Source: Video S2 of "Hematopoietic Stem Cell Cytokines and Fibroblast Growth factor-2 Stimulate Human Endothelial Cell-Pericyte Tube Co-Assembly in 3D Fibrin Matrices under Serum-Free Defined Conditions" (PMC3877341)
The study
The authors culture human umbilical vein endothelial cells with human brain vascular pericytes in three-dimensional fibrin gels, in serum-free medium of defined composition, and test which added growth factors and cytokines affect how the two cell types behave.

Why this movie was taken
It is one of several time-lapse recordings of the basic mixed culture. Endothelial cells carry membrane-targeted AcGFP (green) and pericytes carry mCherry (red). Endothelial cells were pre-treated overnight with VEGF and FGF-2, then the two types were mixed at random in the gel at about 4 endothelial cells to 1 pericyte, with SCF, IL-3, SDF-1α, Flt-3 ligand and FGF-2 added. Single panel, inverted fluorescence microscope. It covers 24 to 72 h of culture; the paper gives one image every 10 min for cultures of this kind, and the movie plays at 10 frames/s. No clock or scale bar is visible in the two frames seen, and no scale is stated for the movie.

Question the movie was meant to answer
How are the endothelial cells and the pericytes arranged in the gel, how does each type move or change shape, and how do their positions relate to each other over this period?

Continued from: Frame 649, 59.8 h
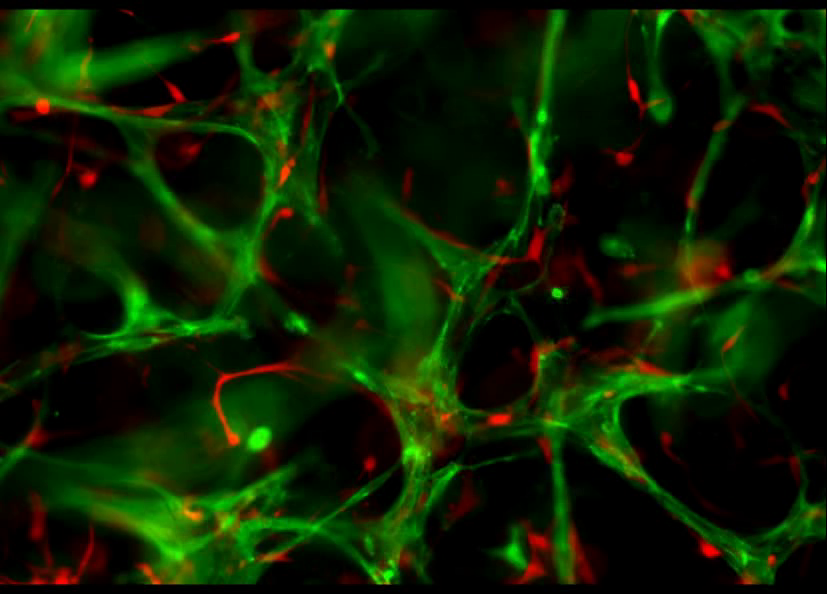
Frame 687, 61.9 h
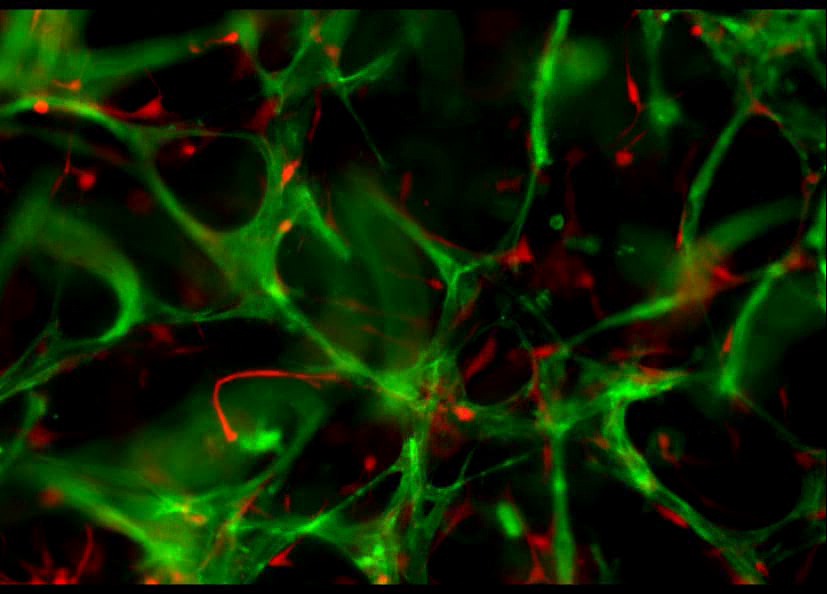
The endothelial cells rebuild the cord that parted at 59.8 h, so that break was temporary. Membrane spans the two stumps by about 60.6 h, and by 61.9 h it has become a straight, narrow cord, as expected if cells first spread across the break and then tension drew them taut. The lower-left cord's blunt end also thins and joins the left junction. The tethered pericyte's process spanned nearby throughout, but the new cord follows the old endothelial line, so guidance by remaining matrix or thin membrane is more likely. The pericyte's fork is now a smooth arc.

The rounded endothelial cell beside that pericyte spreads again from about 60.9 h, which argues against death. No division is resolved, but by 61.9 h a smaller, dimmer endothelial body lies between it and the pericyte, so a daughter, a shed fragment or an out-of-focus neighbour is possible.

On the right, the free-ended strand extends to the central gap's upper-right corner by about 61.6 h. The upper central cord goes on drawing its membrane upward, leaving a thin thread to a pericyte below. The compact pericyte in the gap's floor moves about two body widths toward the central junction, so it can migrate along endothelium. A sharper cord at far right may partly reflect focus.

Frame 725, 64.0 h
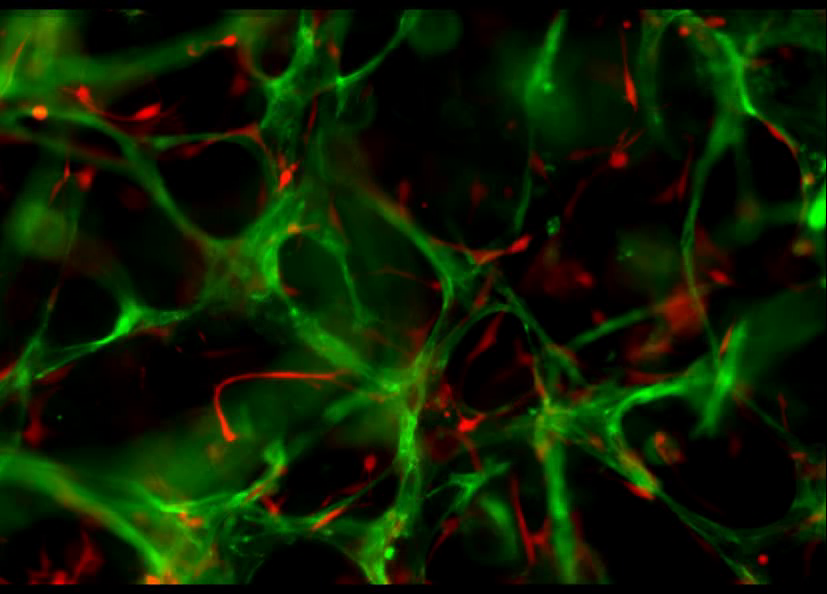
The endothelial cells rebuild the central gap's upper-right boundary while drawing other links in. The faint, beaded strands there become continuous from about 63 h, and by 64.0 h an arch reaches from the central junction to the right-hand cords. Cells probably spread along thin remaining membrane, as in earlier repairs. Farther right, the long cord extends past the crossing strand to the cord below. It follows a fine endothelial thread that had ended at a pericyte there since about 57 h, so cells again thicken an existing line instead of opening a new one.

Elsewhere tension or lost adhesion appears to win. The left-hand curve condenses into a pointed junction. Below the central junction, parallel strands merge, and their side branch withdraws its long tip and gathers into a spread cell that looks separate by 64.0 h. A diagonal endothelial strand fades, leaving an elongated pericyte along its path.

The pericyte below the upper central thread elongates toward the curved cord as that thread shortens. The endothelial cell beside the tethered pericyte moves off toward the lower-left cord, leaving a dim endothelial body behind, yet the pericyte keeps its arc, so that neighbour was not supporting it. The pericyte's round body is now little wider than its process: the cell has become a long spindle reaching to the central junction.

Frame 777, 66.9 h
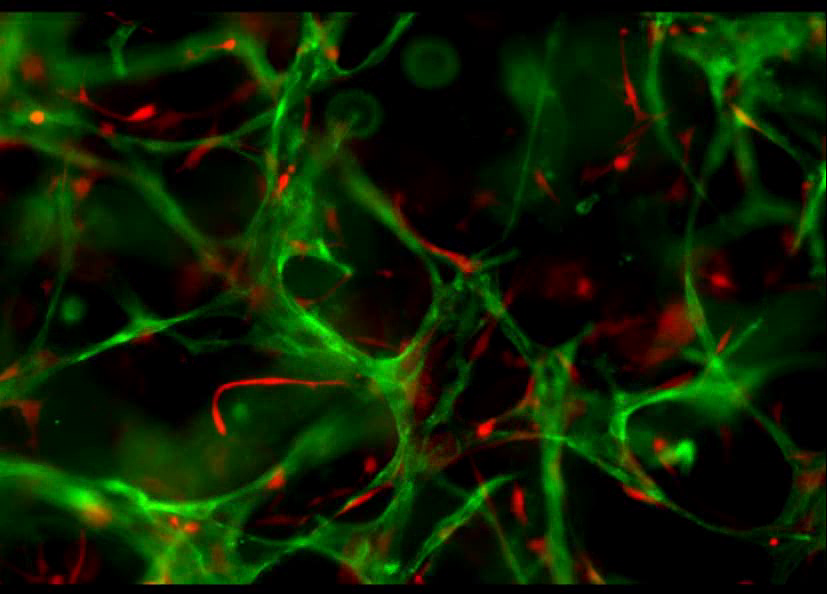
The endothelial cells simplify the arch that formed by 64.0 h: the inner limb to the central junction is gone by about 65.0 h, while the outer limb from the gap's upper corner to the right-hand cords thickens and holds. From 66.0 h the descending cord sends up a new projection, and by 66.9 h a ragged, beaded strand nearly spans the gap inside that limb, beside a spindle-shaped pericyte, probably cells advancing on remaining matrix. The diagonal side strand beyond it shortens to a stub.

Left of this, an endothelial process withdraws steadily and rounds into a bright ball by 66.0 h, then respreads by 66.9 h, its pointed tip meeting the end of a fine pericyte process. Brief rounding would fit mitosis, but no daughters are resolved. Another rounded endothelial body brightens beside a pericyte in the right-hand gap, its fate unclear.

The pericyte at the gap's upper corner draws its outer end in and lies along the cord, suggesting firmer association. The tethered pericyte starts to pull in its gel-side end, by about one original body width, while its long arm still reaches the central junction; this looks like slow movement toward the endothelium. The separated endothelial cell below the junction elongates into a spindle, so it remains viable.

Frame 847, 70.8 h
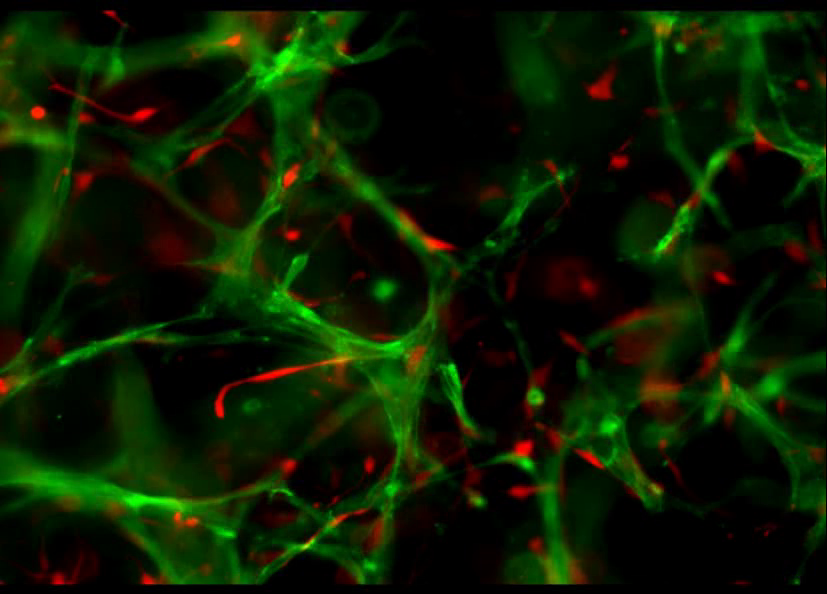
The endothelial cells lose much of the right side of the circuit in this interval. The outer limb of the arch thins from about 68 h to a beaded thread, beside an endothelial body that stays rounded. The ragged strand that was spanning the gap lets go below, bunches up by 68.2 h, stretches down, and ends as a separate spindle by 70.8 h. The lower arc of the right-hand gap parts between about 68.4 and 68.9 h and recoils to a blunt end. At that same place a compact mCherry body splits from about 68.4 h and breaks into small fragments by 70 h, most likely a dying pericyte. Whether its death freed the arc or followed from the break is not resolved. The long right-hand cord thins to a thread that stays continuous, while nearby membrane gathers into a ragged tip.

Left of the gap, the cell that had rounded and respread pulls off its cord at about 68.3 h, moves out to a pericyte and rounds up beside it by 68.8 h. The left-hand cords and central junction persist, and a new endothelial sprout reaches a pericyte at upper centre by 70.8 h.

Pericytes remain where endothelium has withdrawn. The compact one on the gap's floor moves back along its strand toward the right-hand cord, about two body widths. The tethered pericyte continues to draw its rear end toward the network, and the thickest part of the cell now lies in the arm toward the junction.

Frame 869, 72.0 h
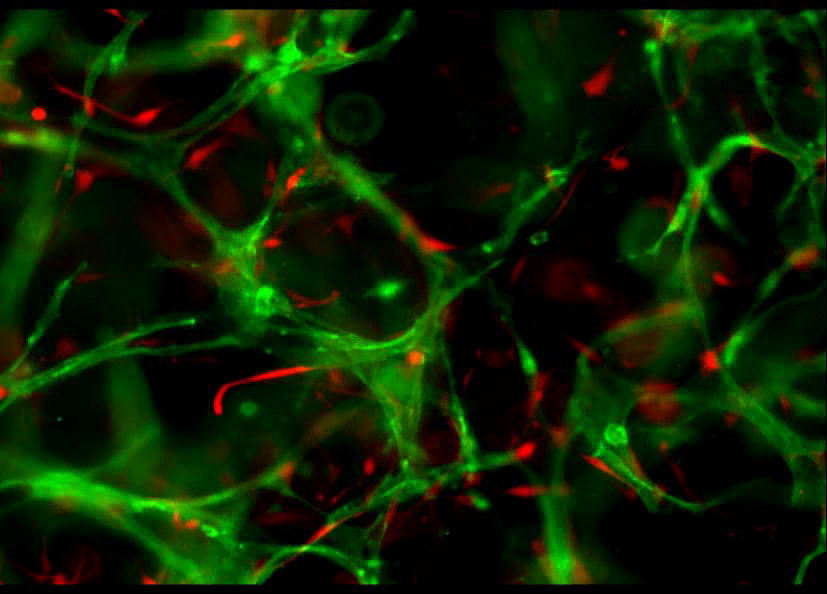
The endothelial cells regain several links, so most of them are still viable despite the pericyte fragmentation seen near 69 h. From about 71.0 h the long right-hand cord refills along the thread that had survived, and by 71.6 h it is a continuous strand to the cord below. The spindle cell beside the descending cord extends a thread upward from about 71.4 h and by 72.0 h appears to span from the central junction to the lower cord. That junction also sends a fine tip toward the broken strand. The two rounded bodies elongate, one in the gel and one within the thinned outer limb, so both are probably live, motile cells.

Loss continues elsewhere: the upper strand of the left-hand cord parts near 71.6 h, leaving a free end, and the blunt sprout shortens into a rounded profile, perhaps a rounding cell or vacuole.

The tethered pericyte's rear end has moved about two original body widths from where its body lay at 64 h, and one pericyte at the central junction compacts. Over 48 h, most compact pericyte bodies stay local, typically shifting about half a body width, but a few crawl along endothelial strands and one draws itself toward the network, while endothelium repeatedly breaks and rebuilds around them. Lumens and wrapping remain unproven here.

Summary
Endothelial cells join into multicellular cords in fibrin, then continually remodel them, probably through spreading, adhesion and actomyosin tension. At 24 h they already form branching strands and sheets around a central gap, with some cells still single. By 41 h they have closed the small ring and added joins. From about 42 h, links repeatedly thin, part and reform. The upper-left strand breaks at 42.2 h, is rebuilt by 45.2 h and fails again by 49.9 h; the junction below the central sheet frays at 50.3 h and is repaired by 52.5 h; the left-to-central cord parts by 59.8 h and is restored by 61.9 h. Much of the right side thins or fails by 70.8 h and partly refills by 72 h. The network ends connected but rearranged, and several early supports are lost.

Most compact pericyte bodies stay local, typically shifting about half a body width in 8 h or more, while their processes change. A few move clearly: one shuttles along the gap's floor, right by 59 h, left by 62.5 h and right again after 66 h, and the long-tethered one gradually draws itself toward the network. One compact mCherry body breaks up at about 69 h, probably a pericyte death.

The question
The movie answers this partly. Arrangement is fairly clear: endothelial cells form the branching network, while pericytes lie singly on cords, at branch points or in the gel (24.0, 41.0 and 72.0 h). In projection, pericyte signal lies on or beside in-focus endothelium no more than chance at 24 h, but about 1.3 to 1.8 times chance from 33 h onward; another recording of the same culture type shows the same trend. Relative behaviour is also visible: endothelial tips advance, retract and reconnect, while most pericytes change shape with little displacement. Pericytes also remain where endothelium has withdrawn (61.9 and 72.0 h), so association is not fixed. The movie does not establish true contact, wrapping, tube lumens, or whether pericytes recruit or stabilise endothelium, because depth is unresolved and there is no endothelial-only control.

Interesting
1. Endothelial cells often rebuild links along nearly the same line (59.8 to 61.9 h). At the right-hand cord a thin thread survives and is refilled (67.6 to 71.6 h), so some apparent repairs may follow membrane that was never lost. In other matrices, tubes also leave proteolysed guidance tunnels that cells can reuse without further MT1-MMP activity (PMC9441561). The pattern is fairly sure, the cause is not. Labelled fibrin with laser cutting of cords, and MT1-MMP inhibition started only after the network forms, would separate the two.

2. One pericyte seems to pour its body along its own process toward the endothelium. Its round end holds its size until about 45 h, halves in width by 65 h, and then retreats about two body widths by 72 h. Its process also changes from a fork to an arc around the loss of an endothelial thread (59.8 to 61 h), so it may be pulled as well as migrating. The shape change is sure, the mechanism is not. A nuclear reporter in pericytes, with laser cutting of the process and myosin inhibition, would test it.

3. Some endothelial cells round up, then respread or crawl away (59.8 to 61.9 h; 66.0 to 68.8 h). This could be reversible loss of adhesion or unresolved mitosis; in the first case a small second body appears nearby. I am unsure. Nuclear, cell-cycle and caspase reporters would separate these, and would show whether the pericyte break-up at 69 h caused the neighbouring cord to part.

